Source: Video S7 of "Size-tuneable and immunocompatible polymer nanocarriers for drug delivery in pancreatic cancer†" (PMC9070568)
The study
The authors make nanoparticles from Pluronic F127 and polydopamine (F127@PDA), load the 40 nm ones with SN38, the active metabolite of irinotecan, and compare loaded particles with free SN38 at matched drug concentrations on four human pancreatic cancer cell lines (AsPC-1, BxPC-3, MIA PaCa-2, PANC-1).

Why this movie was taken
It appears to belong to the live-cell growth comparison of free and nanoparticle-delivered SN38. Cells were seeded in 96-well plates, grown for 24 h, treated, and imaged in an IncuCyte S3 (10x objective, brightfield, no fluorescent marker). Single panel, one field of 1.75 x 1.29 mm, scale bar 400 µm. Images every 3 h for 72 h; the printed clock runs from 0d 0h 0m to 3d 0h 0m. Not stated for this file: which cell line, whether the drug is free or loaded, and the dose; an untreated or empty-particle well cannot be fully excluded.

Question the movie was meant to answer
How do the number, area coverage and shape of the cells change, if at all, over three days under this treatment?

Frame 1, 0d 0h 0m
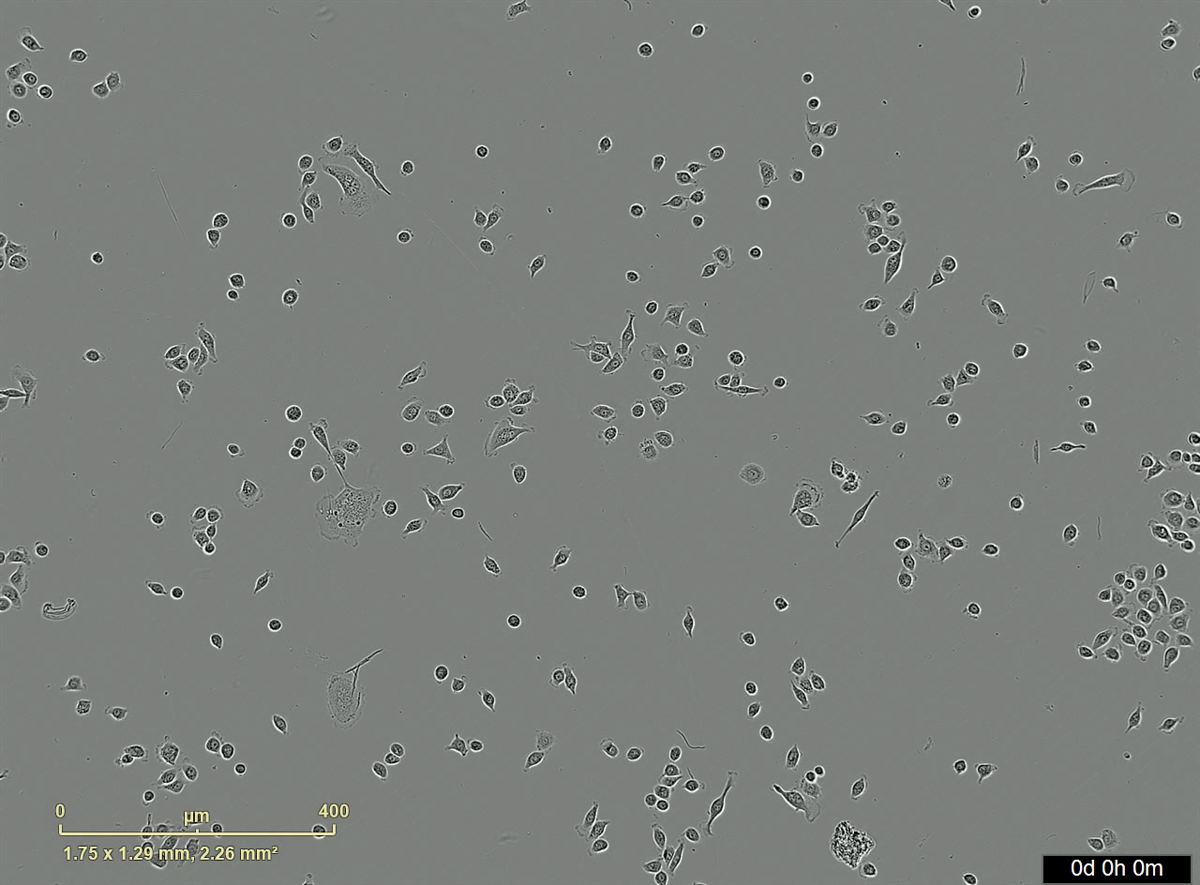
These are human pancreatic cancer cells, which grip the plastic through integrin adhesions, spread and crawl by actin-driven protrusion, and round up briefly to divide. Left alone, such lines multiply until they crowd the well. SN38 would interrupt this by trapping topoisomerase I on DNA. In other work, replication forks that hit these trapped complexes produce double-strand breaks, so cycling cells stall in S or G2; after its prodrug irinotecan, breast cancer cells enlarge and many become polyploid (PMC9368617). Free SN38 can diffuse in, whereas particles are probably endocytosed and release it inside. Neither drug nor particles can be seen here, so only growth, shape and death can report their action.

At time zero the population is sparse: roughly 300 cells, single or in small groups, cover only 8-10% of the surface, leaving ample room to grow. Many are compact and round with bright rims, too many to be all in mitosis, so most are probably weakly spread. Others are polygonal or spindle-shaped with short protrusions, and a few are very broad and flat, perhaps polyploid or senescent-like. One coarse, granular mass near the lower edge may be a dying cell or clump. This variety predates any likely drug effect. It cannot identify the line, since mixed small and large cells are described in both MIA PaCa-2 and PANC-1 (PMC4756684).

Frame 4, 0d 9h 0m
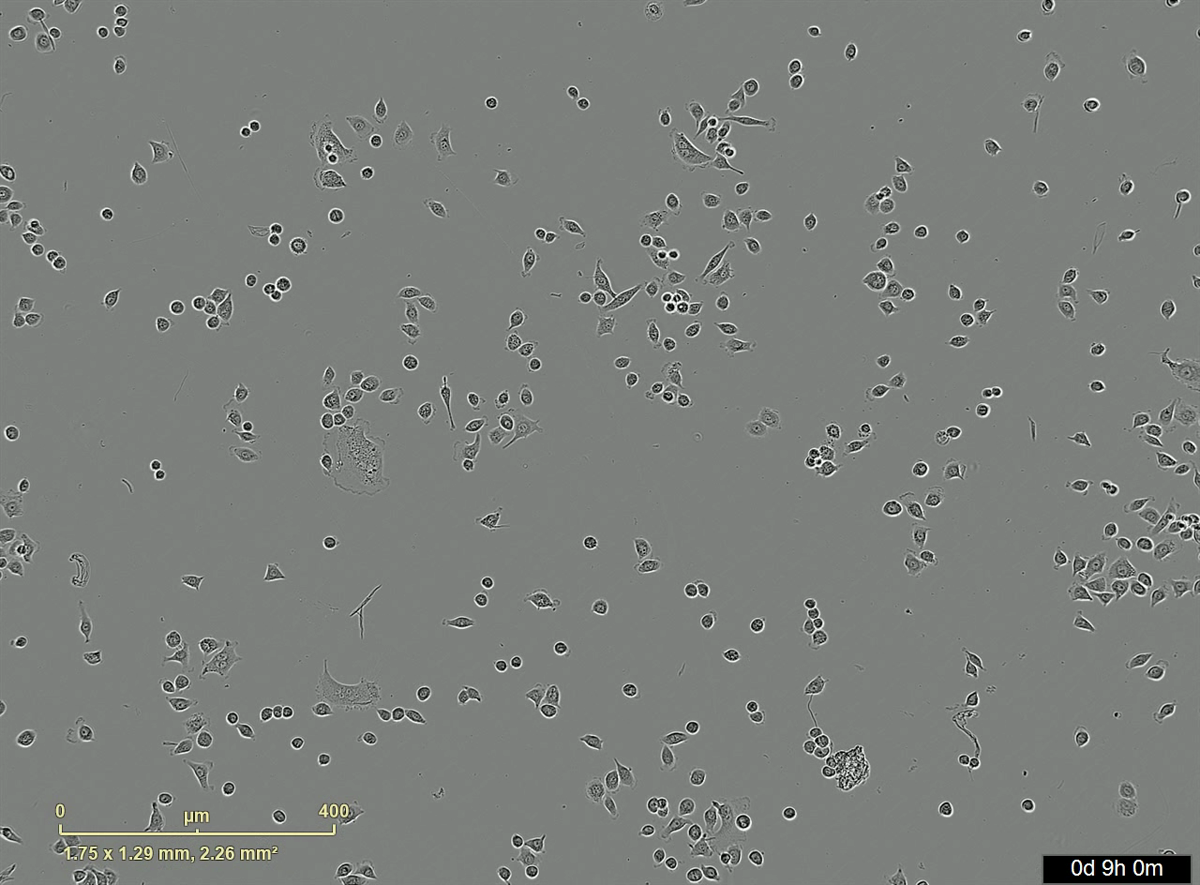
The cells are still crawling and dividing, with no sign yet of arrest or widespread death. Their number rises modestly, perhaps by a fifth to a quarter, though drift of cells across the field edges blurs that estimate. Tight pairs of small, bright, round cells appear in several places, as expected for daughters just out of cytokinesis. This does not rule out SN38: its damage arises mainly during replication, so cells already past S phase could probably still divide, and uptake and release may add delay.

Actin-driven motility is intact. Most single cells have changed position or shape, and the cluster at the right margin now includes more flattened, polygonal cells. The giant flat cell left of centre fans out behind a tapered extension, then draws it in, so it is alive and motile despite its size. Many cells remain round, suggesting weak spreading is typical of this culture. Several rounded cells now sit against the granular mass, which stays coarse and unspread, more like dead material or an aggregate than a living cell.

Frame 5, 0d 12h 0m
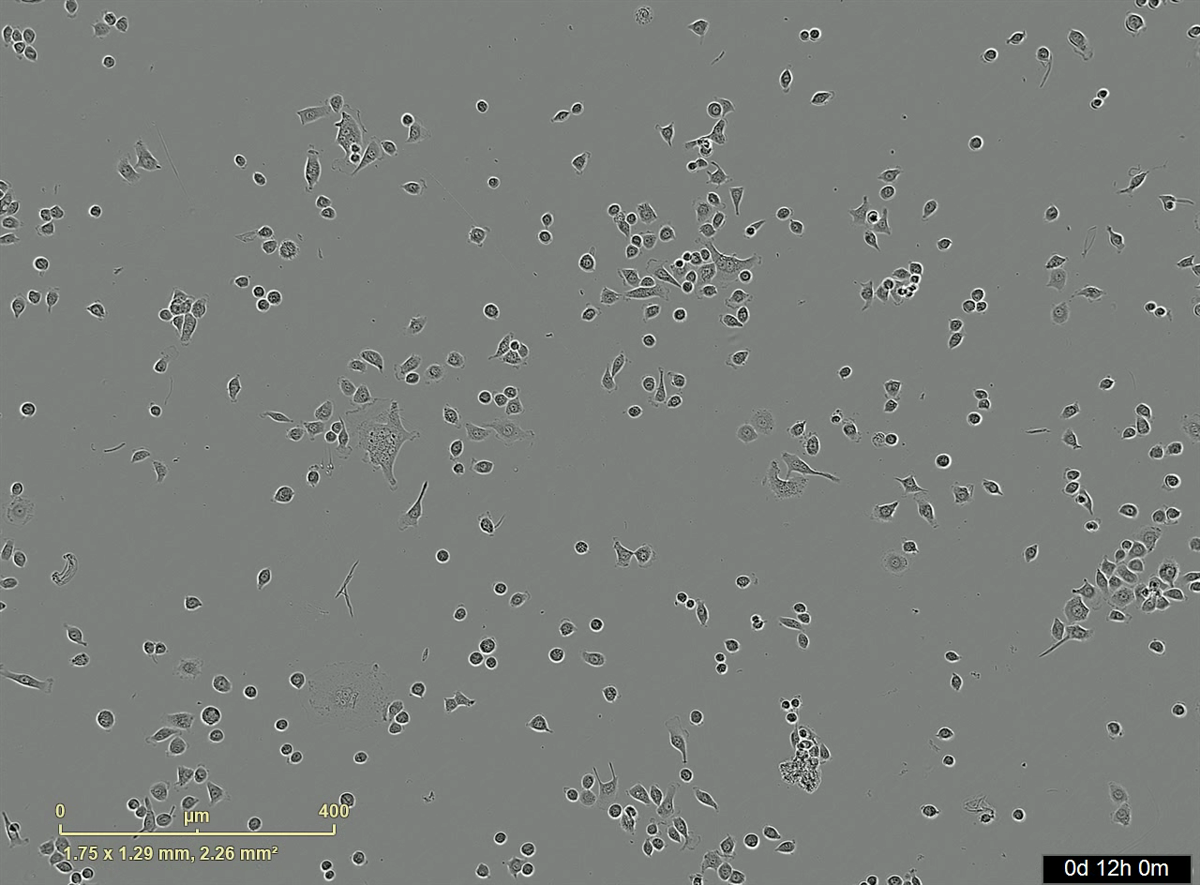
The population keeps rearranging faster than it grows: total number looks close to that at 9 h, and too few divisions separate these frames to distinguish slow cycling from early arrest. Cells instead move into contact. Those at the right margin draw into a tighter patch around a bright, granular core, and a knot of round and spreading cells forms in the upper right. Random crawling plus cell-cell adhesion could produce both.

Spreading varies sharply between individuals. The giant cell left of centre reshapes from a broad sheet into an angular body with drawn-out points, as actomyosin tension between remaining adhesions would do. Another, in the lower left, flattens into a thin, faint disc. These few giants were present early, so they are not good evidence of drug-induced enlargement.

The granular mass shifts, with cells still clustered on it, so it is probably loosely attached and tugged along. Widespread death is still absent.

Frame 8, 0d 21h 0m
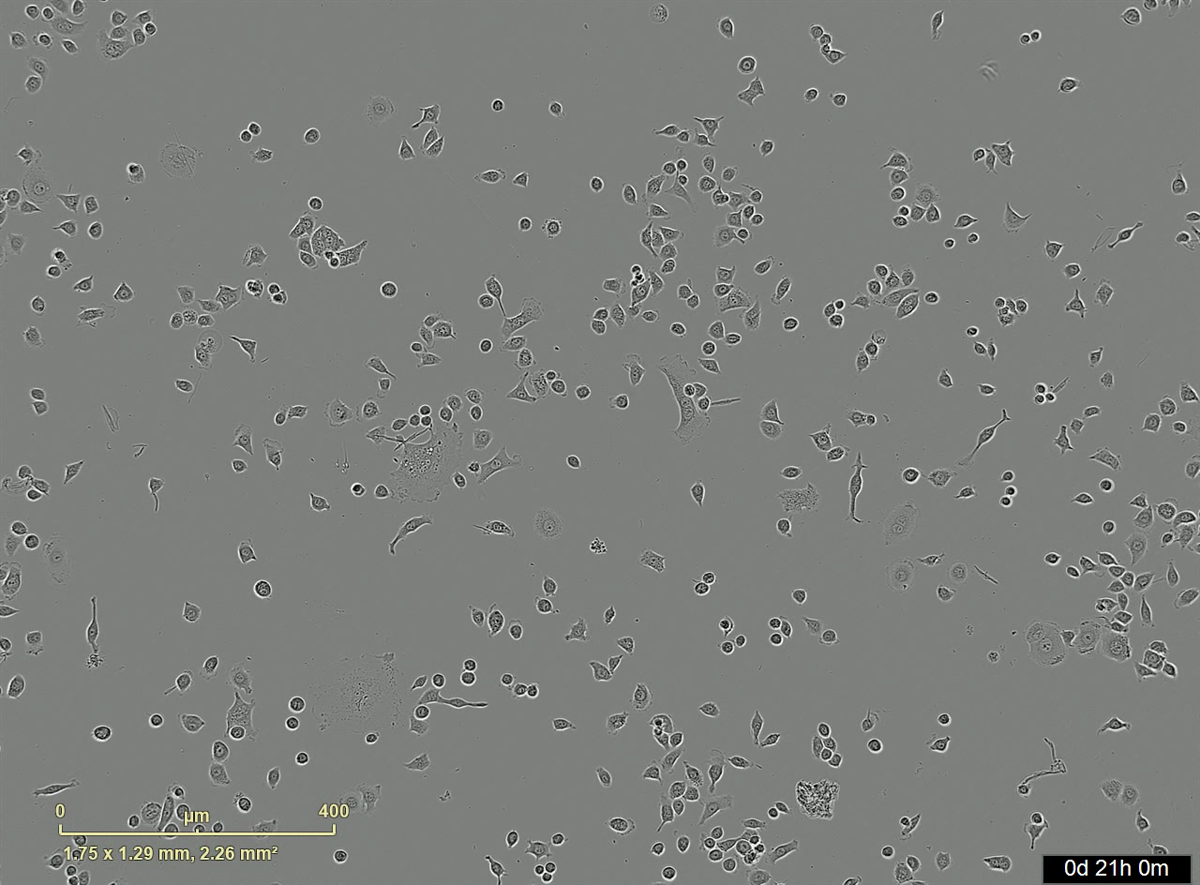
The population is clearly growing: cell number rises by about a fifth between 12 and 21 h, and the covered area grows in step. Migration across the field edges could bias this a little, but SN38 is visibly not stopping the population; slower cycling remains possible.

Shape shifts too. More cells lie broad and thin with a visible nucleus, notably beside the right-margin patch, while several others stretch into long bipolar spindles. Flattening suggests adhesion and lamellipodial spreading are outpacing contraction; spindles suggest opposite ends pulling against firm adhesions. Enlargement during S/G2 arrest could contribute, but these shapes are a minority and also fit ordinary spreading.

The right-margin patch has loosened as its cells spread, whereas the upper-right knot flattens but stays together as a small group, so some cell-cell contacts last for hours and others do not. The granular mass has shed its attached cells, and a small, fragmented-looking body near mid-field may be an apoptotic cell. Such remains are rare, so widespread death has not begun.

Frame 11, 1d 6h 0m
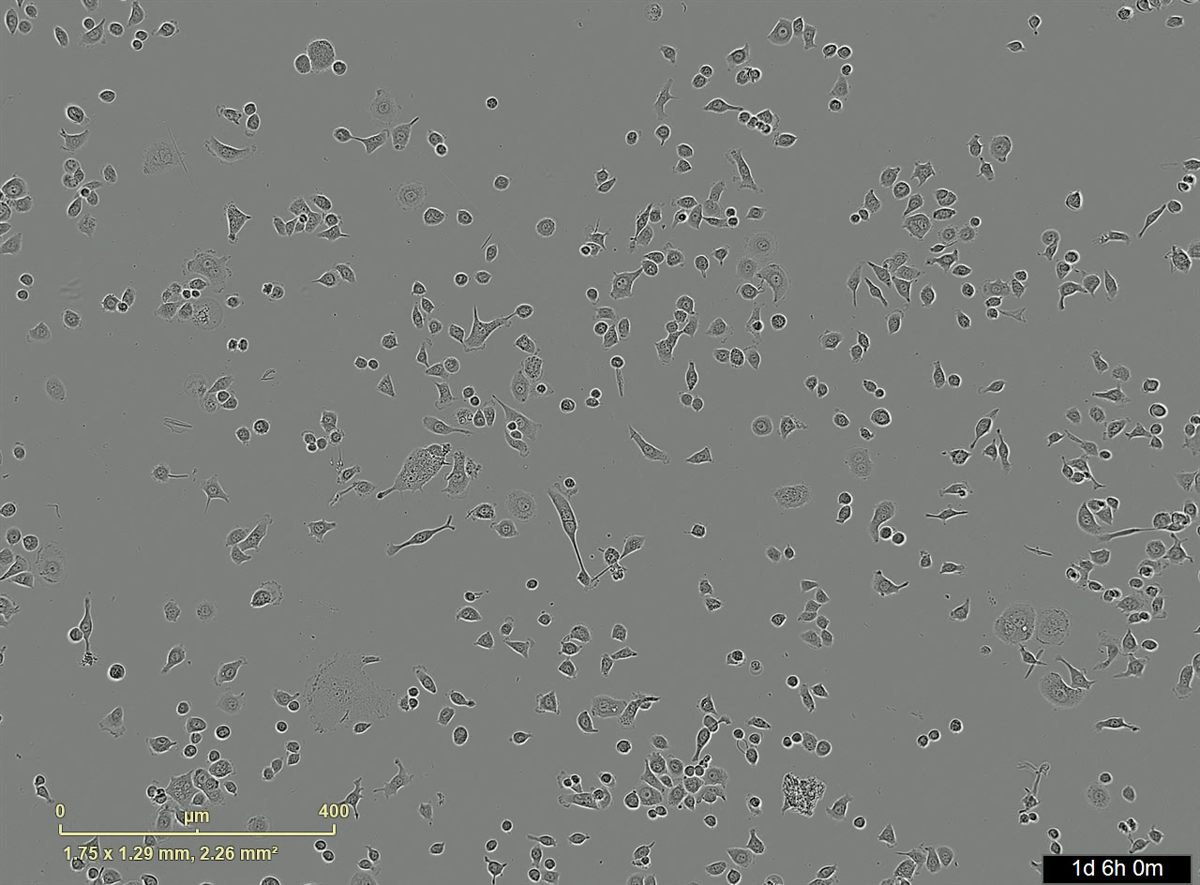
The population is still growing slowly: cells have become somewhat more numerous and cover more of the plastic, especially toward the right side. One bipolar spindle cell right of centre swells and rounds in its middle by 27 h while keeping two thin processes, and a tight round pair occupies its place at 30 h. It most likely entered mitosis and divided, although with 3 h sampling two cells could have moved in. If so, at least some cells still pass from G2 into mitosis more than a day in, so any SN38 present has not imposed a complete block; slower cycling remains possible.

Large cells remain contractile. The giant left of centre stays broad until 27 h, then draws into a compact body with a tapered tail, consistent with actomyosin pulling in its edge. A large granular cell, probably one from the upper-left cluster, crawls toward the top edge and rounds up by 30 h, through either mitosis or loss of adhesion. Fragmented bodies remain rare, so there is no wave of death.

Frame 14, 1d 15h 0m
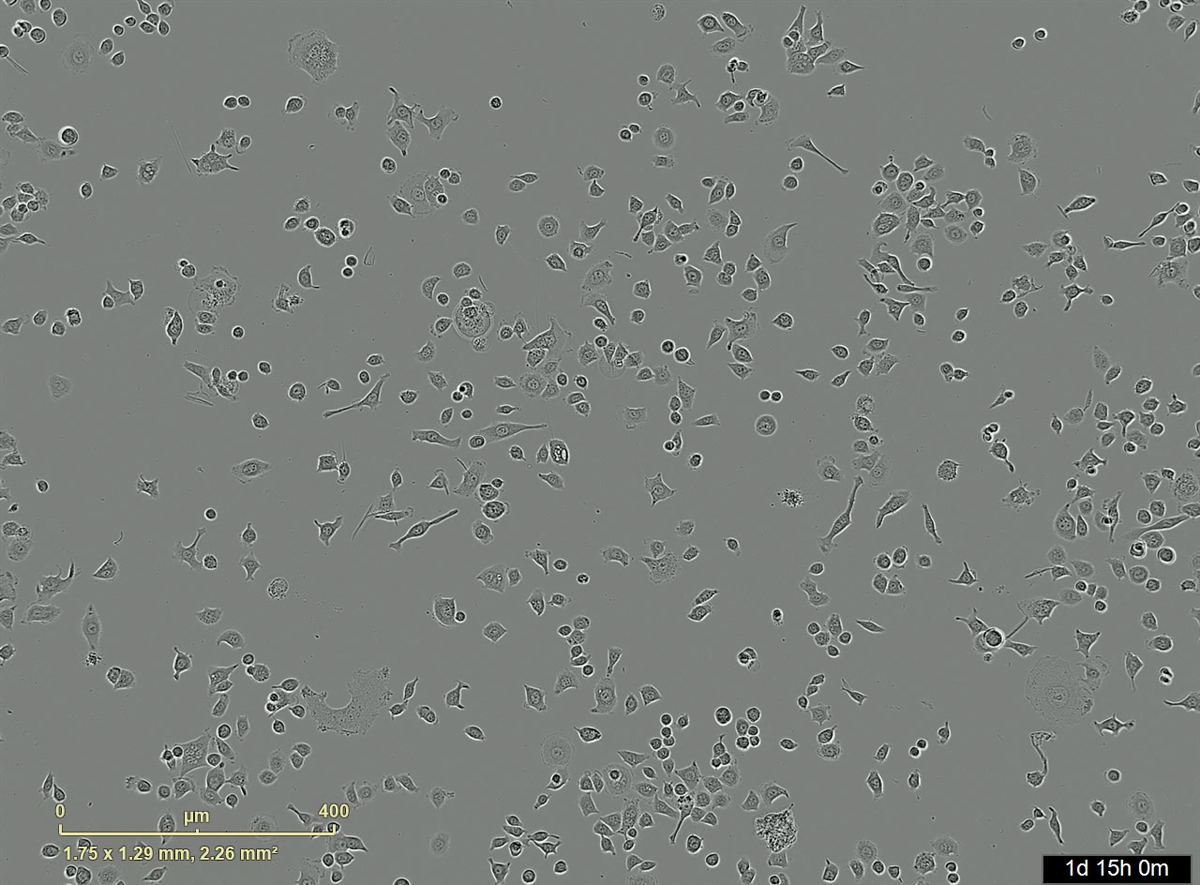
The population is still alive, motile and growing slowly, and one cell now gives clearer evidence of death. A broad, granular cell right of centre collapses between 30 and 33 h into a dark cluster of blebs that stays put through 39 h. This suggests apoptosis, in which caspases dismantle the cortex and adhesions. One death could be spontaneous or drug-related, and no wave follows.

The large cells keep remodelling. The one that rounded near the top edge re-spreads by 33 h into a wide sheet holding many nucleus-like bodies, abuts a second broad sheet at 36 h, then draws into a single disc. It is therefore probably multinucleate, from repeated failed divisions or fusion, and its rounding was more likely transient detachment than a completed division. The giant left of centre contracts into a lumpy mass by 33 h; a granular sphere about 50 µm across lies nearby at 36 and 39 h, probably the same cell, now weakly attached. The faint giant at lower left pulls in one side to form a crescent.

On the right, one giant flattens into a very thin disc. Beside it, a flat body with two nuclei gives way by 39 h to a bright sphere about 30 µm wide on a flat remnant, as a large cell entering mitosis would look, though a cell lying on top is possible.

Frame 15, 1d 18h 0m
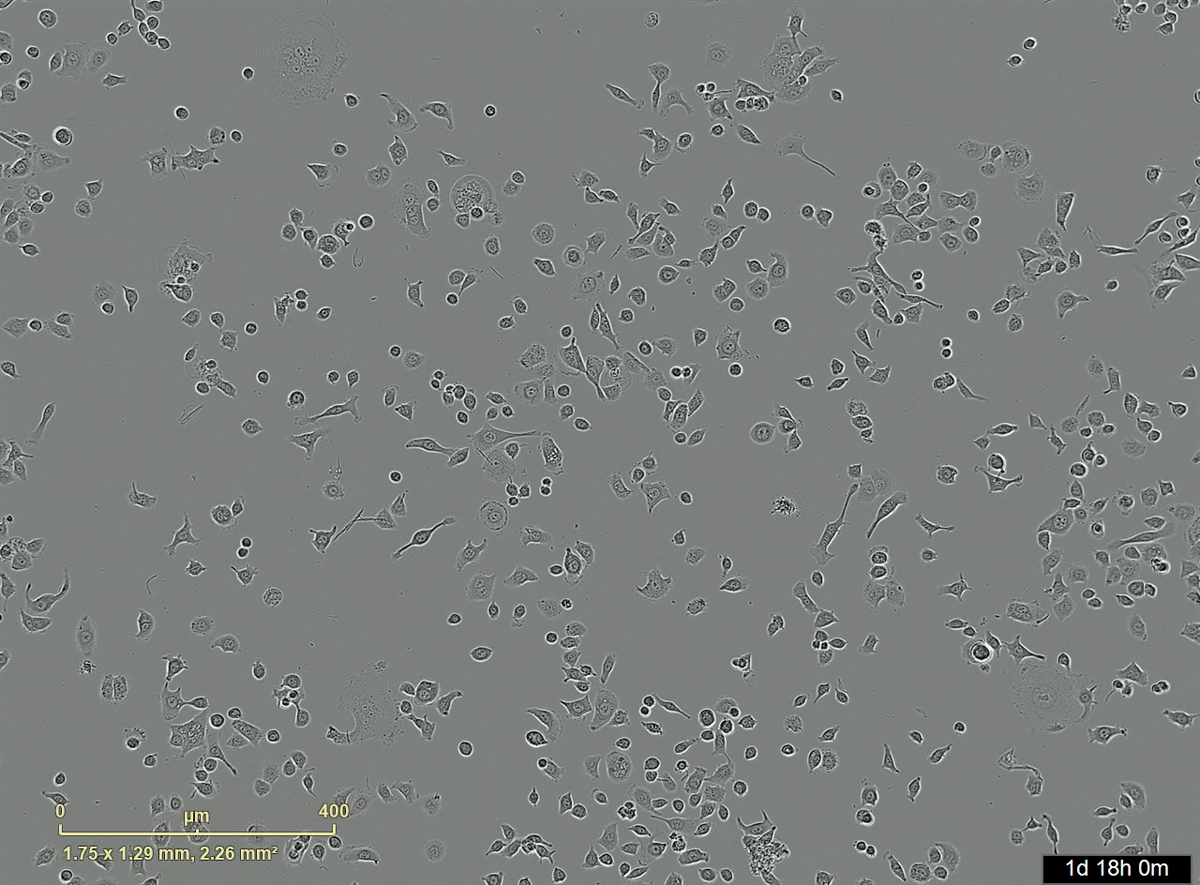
The population stays alive and motile, with total number close to that at 39 h. Division is probably continuing: right of centre, one compact round cell at 39 h seems to be replaced by a tight round pair at almost the same spot, although a crawling neighbour could mimic this.

The clearest change is in a large cell: the one near the top edge goes from a compact disc to a very thin sheet roughly 140 µm across. Thinning exposes a central cluster of at least six nucleus-like bodies, so it is probably multinucleate; one failed division could not produce so many, whereas repeated failures or cell fusion could. Repeated swings in its shape point to reversible adhesion and contraction, not a steady drug-driven enlargement. The lower-left giant also thins and re-spreads from its crescent.

The granular sphere left of centre, with small cells stuck to it, now appears about 175 µm away. Its roundness, bright halo and long jump suggest weak attachment, so it may be a detaching or dying giant rather than a crawling one.

The bright sphere beside the right-hand giants is still round after at least 3 h. If it is in mitosis, that is slow. The blebbed cluster stays put without re-spreading, strengthening the case for apoptosis, and no wave of death follows.

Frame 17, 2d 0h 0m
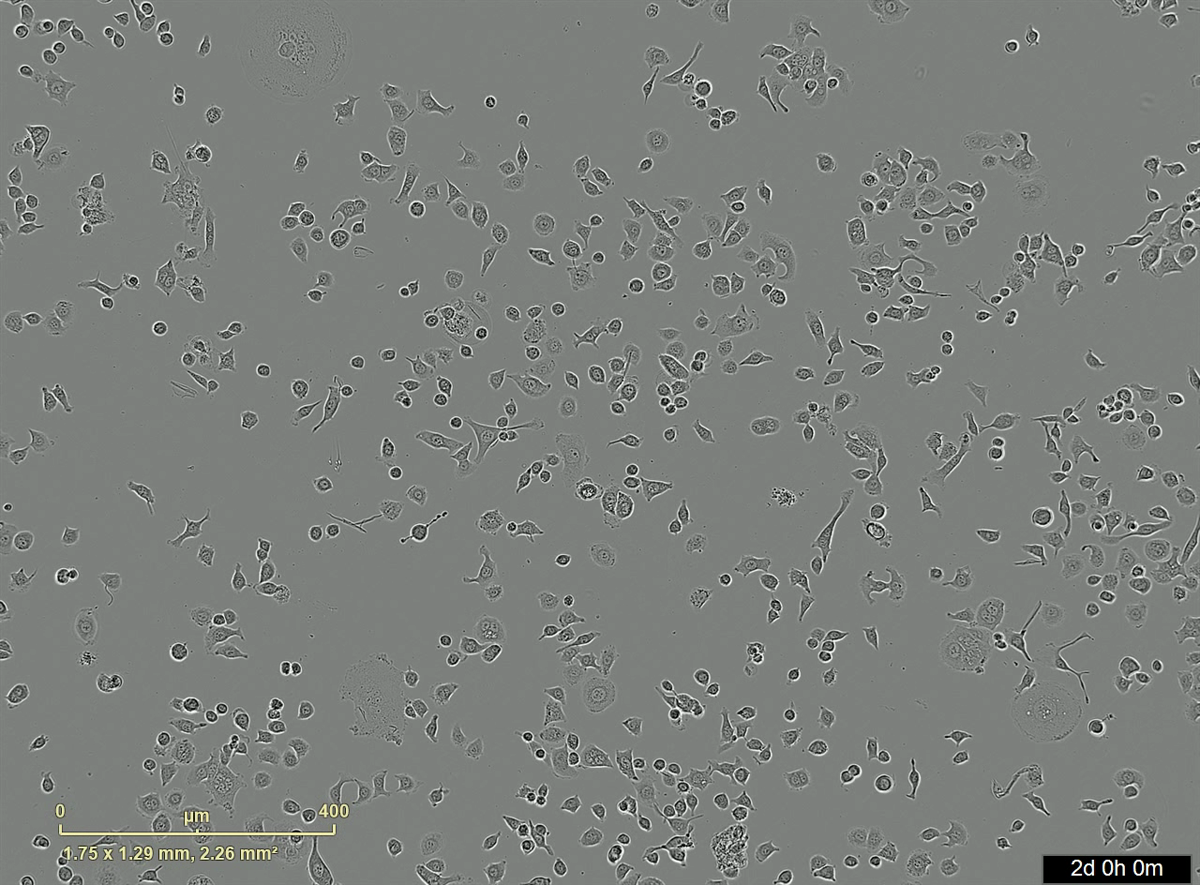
The population remains alive, motile and far from crowded, and its number shows no clear gain over these 6 h. Division still goes on. The bright, rounded large cell beside the lower-right giant gives way by 45 h to a flat patch with several nuclei, split by straight borders into at least three compartments, which broadens by 48 h. Daughters of a large, slowly dividing cell that re-spread beside a flat partner would look like this, though neighbours may have joined.

Right of centre, a plump round cell shows a line across its middle at 45 h and becomes an oval with two lobes, each with a nucleus, by 48 h: either unseparated daughters or a binucleate cell. Nearby, the tight round pair keeps its position and shape throughout, so daughters can stay round and touching for 6 h and such a pair dates a division only loosely.

Some cells look stressed. Beside the long spindle right of centre, a cell containing large vacuoles at 45 h is followed by a thick-rimmed, rounded body at 48 h. This could be swollen endocytic compartments, then degeneration, but does not show nanoparticle uptake. Still, no wave of death follows. The giant near the top edge stays a thin disc, so adhesion currently outweighs contraction there.

